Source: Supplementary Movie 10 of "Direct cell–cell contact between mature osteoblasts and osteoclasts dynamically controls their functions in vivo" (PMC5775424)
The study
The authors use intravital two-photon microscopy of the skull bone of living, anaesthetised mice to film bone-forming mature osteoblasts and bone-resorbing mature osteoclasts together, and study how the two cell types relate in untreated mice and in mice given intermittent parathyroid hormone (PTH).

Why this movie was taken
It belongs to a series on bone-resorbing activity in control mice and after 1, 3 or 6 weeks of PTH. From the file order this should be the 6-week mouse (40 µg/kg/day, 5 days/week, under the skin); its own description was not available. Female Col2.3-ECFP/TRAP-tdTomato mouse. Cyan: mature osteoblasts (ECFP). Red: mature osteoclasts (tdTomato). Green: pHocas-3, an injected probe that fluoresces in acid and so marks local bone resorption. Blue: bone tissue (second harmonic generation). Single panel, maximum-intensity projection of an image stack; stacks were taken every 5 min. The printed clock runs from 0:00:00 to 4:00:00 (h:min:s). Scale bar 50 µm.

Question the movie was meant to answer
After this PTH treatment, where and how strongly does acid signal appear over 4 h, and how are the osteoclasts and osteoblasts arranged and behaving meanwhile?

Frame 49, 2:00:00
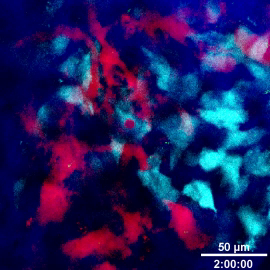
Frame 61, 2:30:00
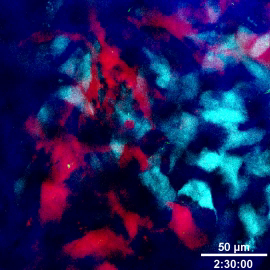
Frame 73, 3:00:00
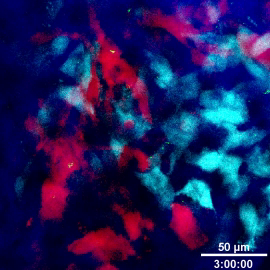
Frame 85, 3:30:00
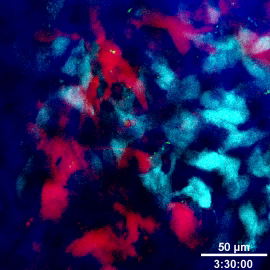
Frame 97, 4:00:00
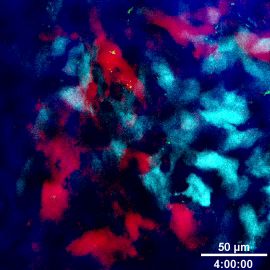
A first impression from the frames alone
An osteoclast compacts, leaves an osteoblast and gains its first strong acid focus within about the same half hour. Seen: the open network of arms fills in after about 2:10-2:30. The right limb draws off the profile-bearing osteoblast around 3:00-3:05. A clear pHocas-3 focus rises on the upper body at about 2:55-3:10, and a second gathers on the inner edge of the right limb after about 3:40. Established: osteoclasts are described as switching between motile non-resorbing and more static resorbing states, and osteoblast contact is reported to go with non-resorption. Inference: this may be one cell passing from probing to resorbing on release from contact. The order (shape first, then release and acid almost together) could show whether contact loss is a trigger or a by-product of compaction. It is one cell, it still overlaps other osteoblasts, and its acid lies away from the released edge.

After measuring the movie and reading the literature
Osteoclast fills in, slows, then turns acid
In a PTH-treated mouse one branched bone-resorbing cell filled in its shape, slowed its shape changes and lit up with an acid spot, but its brief touch with one bone-forming cell ended just after the acid began and its other overlaps never ended, so release from contact is not supported as the trigger.

The trigger claim fails its available tests, so that comes first. Shifting the acid trace in time matches contact as well in 50% of shifts and filling in 21%. With one cell, no z-stack and no perturbation, cause is untested.

What is seen: in a mouse given PTH for six weeks, one branched osteoclast filled in. Gaps between its arms were 32-67% red until 1:55 and 82-98% from 2:30. A pHocas-3 focus on its upper body was sustained from 2:55, after single weaker spots at 2:00 and 2:30, and more foci gathered on the inner edge from about 3:25. Shape change per 10 min fell from about 0.24 to 0.14 in the last 75 min, and more strongly in the upper body. That fits a change to a quieter, acid-secreting state, though a compact outline lowers this index by geometry alone.

The first reader's contact story needs correcting. The limb arrived on the osteoblast's right lobe at 1:50, left briefly at 2:30, and left finally between 3:00 and 3:05. Acid was already rising at 2:55. The limb had been off the lobe for most of the first 105 min without acid. Larger overlaps with other osteoblasts persisted, and the focus lay about 65 µm away. Overlap in a projection is not proof of contact.

Other cells do not make a rule. The lower-left cell in the same field had acid without compaction, first when its shape change was highest, and lost acid when it was low. The one cell tracked in control Movie 7 rounded as acid pixels fell. The one cell tracked in Movie 2 rounded and withdrew while acid rose over about 165-255 min, with a little acid beforehand. So 2 of 4 tracked cells go from branched to compact with rising acid.

I put an ordinary motile-to-resorbing switch at 0.5 and coincidence at 0.27. Depth or display remains possible: blue signal under the cell fell more than its surroundings, and the probe was displayed with gamma 2.5.

The paper shows the known form: acid gain on separation in Fig. 2g, higher deformation in contacting osteoclasts in Supplementary Fig. 3, and a nearly flat average for this field in Fig. 6e. Alternating migration and stationary resorption is known in culture (PMC5482982). What remains new is only the order of events in one cell.

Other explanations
(1) Unrelated events close in time, 0.27. For: time-shift tests are not significant; lower-left acid comes and goes without this shape change. Against: motility falls in the same cell at the same time.

(2) Depth or display artefact, 0.12. For: blue signal under this cell falls 85 to 36 while a nearby patch falls 118 to 87; late/early 0.62 against a background median 0.85; pHocas-3 was shown with gamma 2.5, which can sharpen an onset. Against: lateral drift is small; one punctum persists and others appear later.

(3) Release from osteoblast contact triggers resorption, 0.06. For: contacting osteoclasts have lower BRI in the paper (Fig. 2h); a weak acid spot coincides with the 2:30 contact gap. Against: a weak spot also occurred at 2:00 during contact; acid precedes final loss; other overlaps remain; 50% of time shifts do as well.

(4) Acidic vesicle or taken-up probe rather than a resorption site, 0.05; cannot be excluded, punctate size fits (inference).

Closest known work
Nearest, opened: PMC5775424 (source). Same: probe, cells, contact loss with rising BRI in Fig. 2g, dendritic motile contacting osteoclasts against static resorbing ones. Left as new: only the 5-min order of filling, slowing, acid and last touch in one cell.

PMC5482982, opened: cultured osteoclasts making pits follow stationary resorption alternating with migration; those making trenches resorb while moving. Same alternation; differs in being in vitro and following actin and collagen, not contact.

PMC6443987, opened: review describing adherent acid-secreting R and moving N osteoclasts, and the contact claim. Differs: no single-cell order.

PMC6237210 and PMC6154041, abstracts only: intravital pH probe with bisphosphonates; review of shape change and resorption modes.

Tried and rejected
Green minus blue as acid measure: zero even for a visible focus. First top-hat ROI was misplaced; the corrected one recovers this focus and the lower-left positive control. The automatic spot list picked osteoblast texture. Counting acid pixels per cell window at low green failed: it masked the brightest foci and gave only 0-12 px for the target, so it was not used to count acid-positive cells. Whole-cell solidity in the main movie rejected. The Movie 2 distance measure misses faint cyan and does not reproduce the authors' 3D contact. Matrix removal under the cell cannot be separated from depth or shading in a projection.

